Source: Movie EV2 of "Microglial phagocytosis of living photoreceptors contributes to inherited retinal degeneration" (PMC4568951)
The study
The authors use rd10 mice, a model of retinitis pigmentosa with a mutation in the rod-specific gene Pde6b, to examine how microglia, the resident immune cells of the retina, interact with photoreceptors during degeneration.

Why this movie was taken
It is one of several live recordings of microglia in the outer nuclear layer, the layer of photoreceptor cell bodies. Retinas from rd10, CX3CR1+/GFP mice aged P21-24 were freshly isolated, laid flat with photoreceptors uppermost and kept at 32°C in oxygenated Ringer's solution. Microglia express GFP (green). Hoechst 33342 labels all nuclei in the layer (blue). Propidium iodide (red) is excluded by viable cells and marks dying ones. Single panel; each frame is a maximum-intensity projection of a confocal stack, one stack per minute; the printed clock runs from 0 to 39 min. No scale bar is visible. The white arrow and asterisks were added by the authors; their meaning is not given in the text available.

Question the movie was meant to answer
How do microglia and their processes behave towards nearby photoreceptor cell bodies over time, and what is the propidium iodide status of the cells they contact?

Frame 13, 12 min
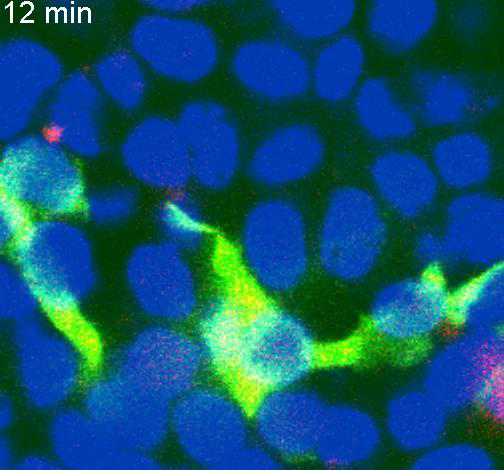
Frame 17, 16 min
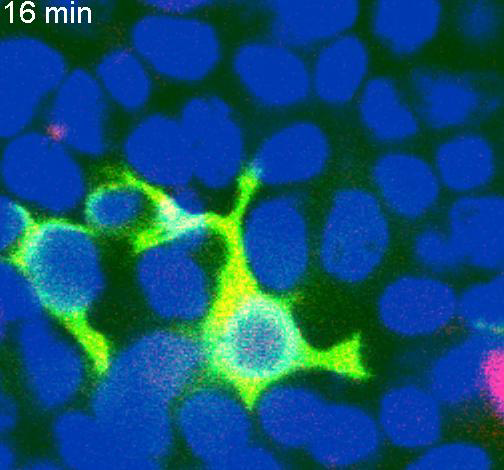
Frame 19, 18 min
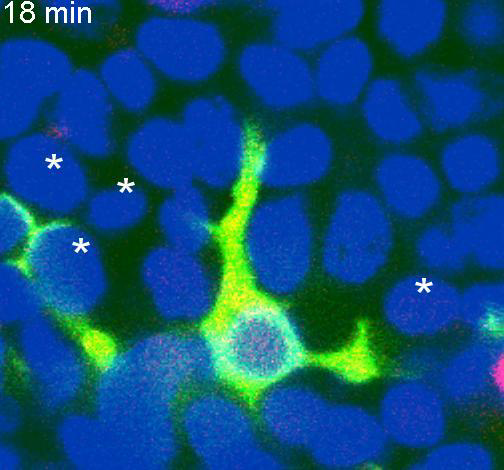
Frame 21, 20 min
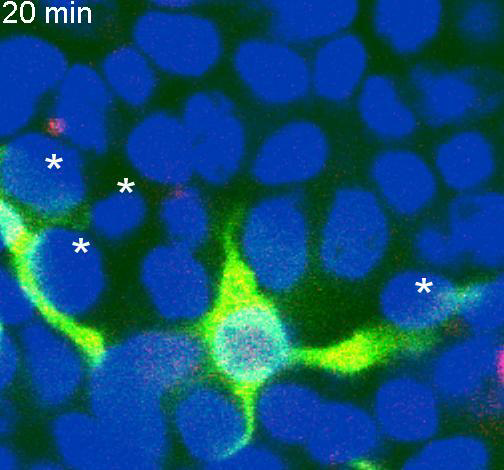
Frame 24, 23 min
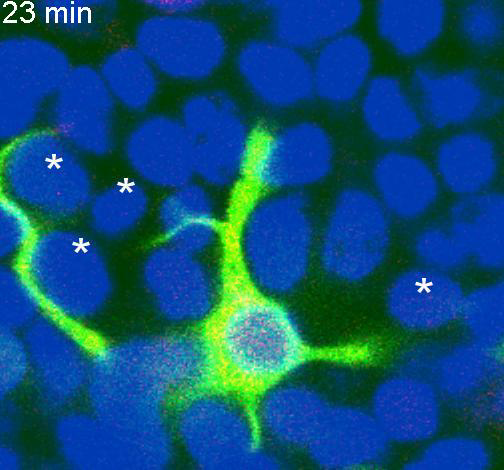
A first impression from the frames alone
Nucleus in the phagocytosing soma gradually becomes propidium iodide-positive while the cell stays motile. Seen: the ringed nucleus is mainly Hoechst-labelled at 11-12 min, speckled with propidium iodide from about 15 min and plainly stained by 28-39 min. The cell keeps its GFP and keeps extending processes. Inference: options are selective dye uptake by the microglia, early membrane damage after a large meal, or an ingested rod nucleus staining above or below the host nucleus. Gross lysis is unlikely because GFP is retained. This challenges a simple reading of propidium iodide as a marker of dead cells here.

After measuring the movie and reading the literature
Nucleus inside a moving microglia slowly takes dead-cell dye
In one retinal immune cell that had just eaten a neuron, a round nucleus in its body slowly filled with a dye meant to mark dead cells while the cell kept moving, but the movie cannot say whether that nucleus is the cell's own or one it ate earlier.

What cannot be settled comes first: whose nucleus this is. The movie holds only maximum projections, so the deciding test, single optical sections or a microglial nuclear label, could not be run.

A microglia in a degenerating retina wraps a rod and draws it to its cell body by about 11-12 min. Beside it sits a round nucleus with a bright GFP rim. Over the next half hour that one nucleus fills with propidium iodide, a dye that intact cells exclude. Mean red climbs from 42-53 at frames 8-13 to 142-154 at frames 36-40 with green flat. The late excess over matched GFP pixels is about 90 grey levels, and the nucleus goes from darker to brighter than its rim. Thirty rod nuclei gain 2.4 levels on average, though one gains 21.9. The cell keeps GFP and still moves, with turnover falling from 0.50 to 0.34 per frame.

The count is one nucleus in one cell. A second GFP-rimmed nucleus at the left edge looked like a repeat, but fixed boxes show a focus-linked jump and no steady rise, so I withdraw it. None of five other movies shows it by eye, and none was tracked. A straight line fits the rise nearly as well as a start at frame 11, so a link to the meal is unproven.

For the host nucleus: a nuclear body is seen in the soma from frame 1, and its green is 138-153 where one engulfed rod shows 76-103. Against: the rod's own green rose as it approached the soma; its size is in the rod range; other nuclei overlap this spot late; and a hollow with a GFP rim is how eaten rods look in this paper. I put host at about 50% and eaten rod at about 43%.

The authors describe the second reading: rods in phagosomes become PI-positive, then fade in about 10 min. In EV1 and EV3 red bodies do fade; this one does not before the movie ends. Fig 5B stops at 11 min, and the legend omits the change. A follow-up paper scores PI gain in engulfed nuclei. Dye entry without lysis in cultured microglia after P2X7 activation and death of phagocytic zebrafish microglia are known. Mechanism and light damage are untested. The observation stands; its challenge to propidium iodide as a death marker does not yet.

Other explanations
1) An eaten rod becoming permeable in its phagosome; about 43%. For: the authors report PI appearing in eaten rods up to 30 min after ingestion, and hollow GFP rims mark phagosomes; an identity swap out of view at frames 13-14 is possible. Against: greener than the one engulfed rod, present by eye from frame 1 with no other host nucleus visible, and no fading; but the host nucleus could lie outside the imaged depth. 2) A red body above or below the host nucleus; about 5%. Against: red fills the disc evenly. 3) Spill-over, focus or display change; about 2%. Against: green flat, cytoplasm red falls. 4) Tissue-wide dye build-up or phototoxicity: too small alone (rod mean +2.4, one +21.9), but light damage to this GFP cell is not excluded as the cause under either identity.

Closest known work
Nearest: PMC4568951 (source, opened): PI gained by eaten rods in phagosomes; same signal, assigned to prey and fading; this nucleus not mentioned. PMC4958518 (passages opened): same assay, scores PI developing in engulfed nuclei. PMC6247771 (passages opened): cultured human microglia take up YO-PRO-1 and ethidium in 15-30 min after P2X7 agonist, independent of lysis; different dyes, added agonist, not retina. PMC11524473 (passages opened): zebrafish microglia die by necroptosis after becoming phagocytic; no PI filming in passages read. PMC3568910 (search abstract only): P2X7 dye uptake and death in a microglial line. Left as new: one unmentioned nucleus that reddens for about 25 min without fading, and only if it is the host's.

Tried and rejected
First tracker drifted off the nucleus late; replaced by segmentation of the low-GFP hole, same rise. Link in time to the meal: unproven. The edge nucleus as a second case: withdrawn, since fixed boxes do not show a steady rise. Hole growth as swelling: not steady (1,945, 2,315, 1,975, 2,574, 2,915 px). Chromatin pattern: uninformative, red flat and Hoechst capped. Hoechst loss: not measurable. Literature: 7 searches returned results; an eighth failed because calls ran out (the first version of this report gave a wrong number).

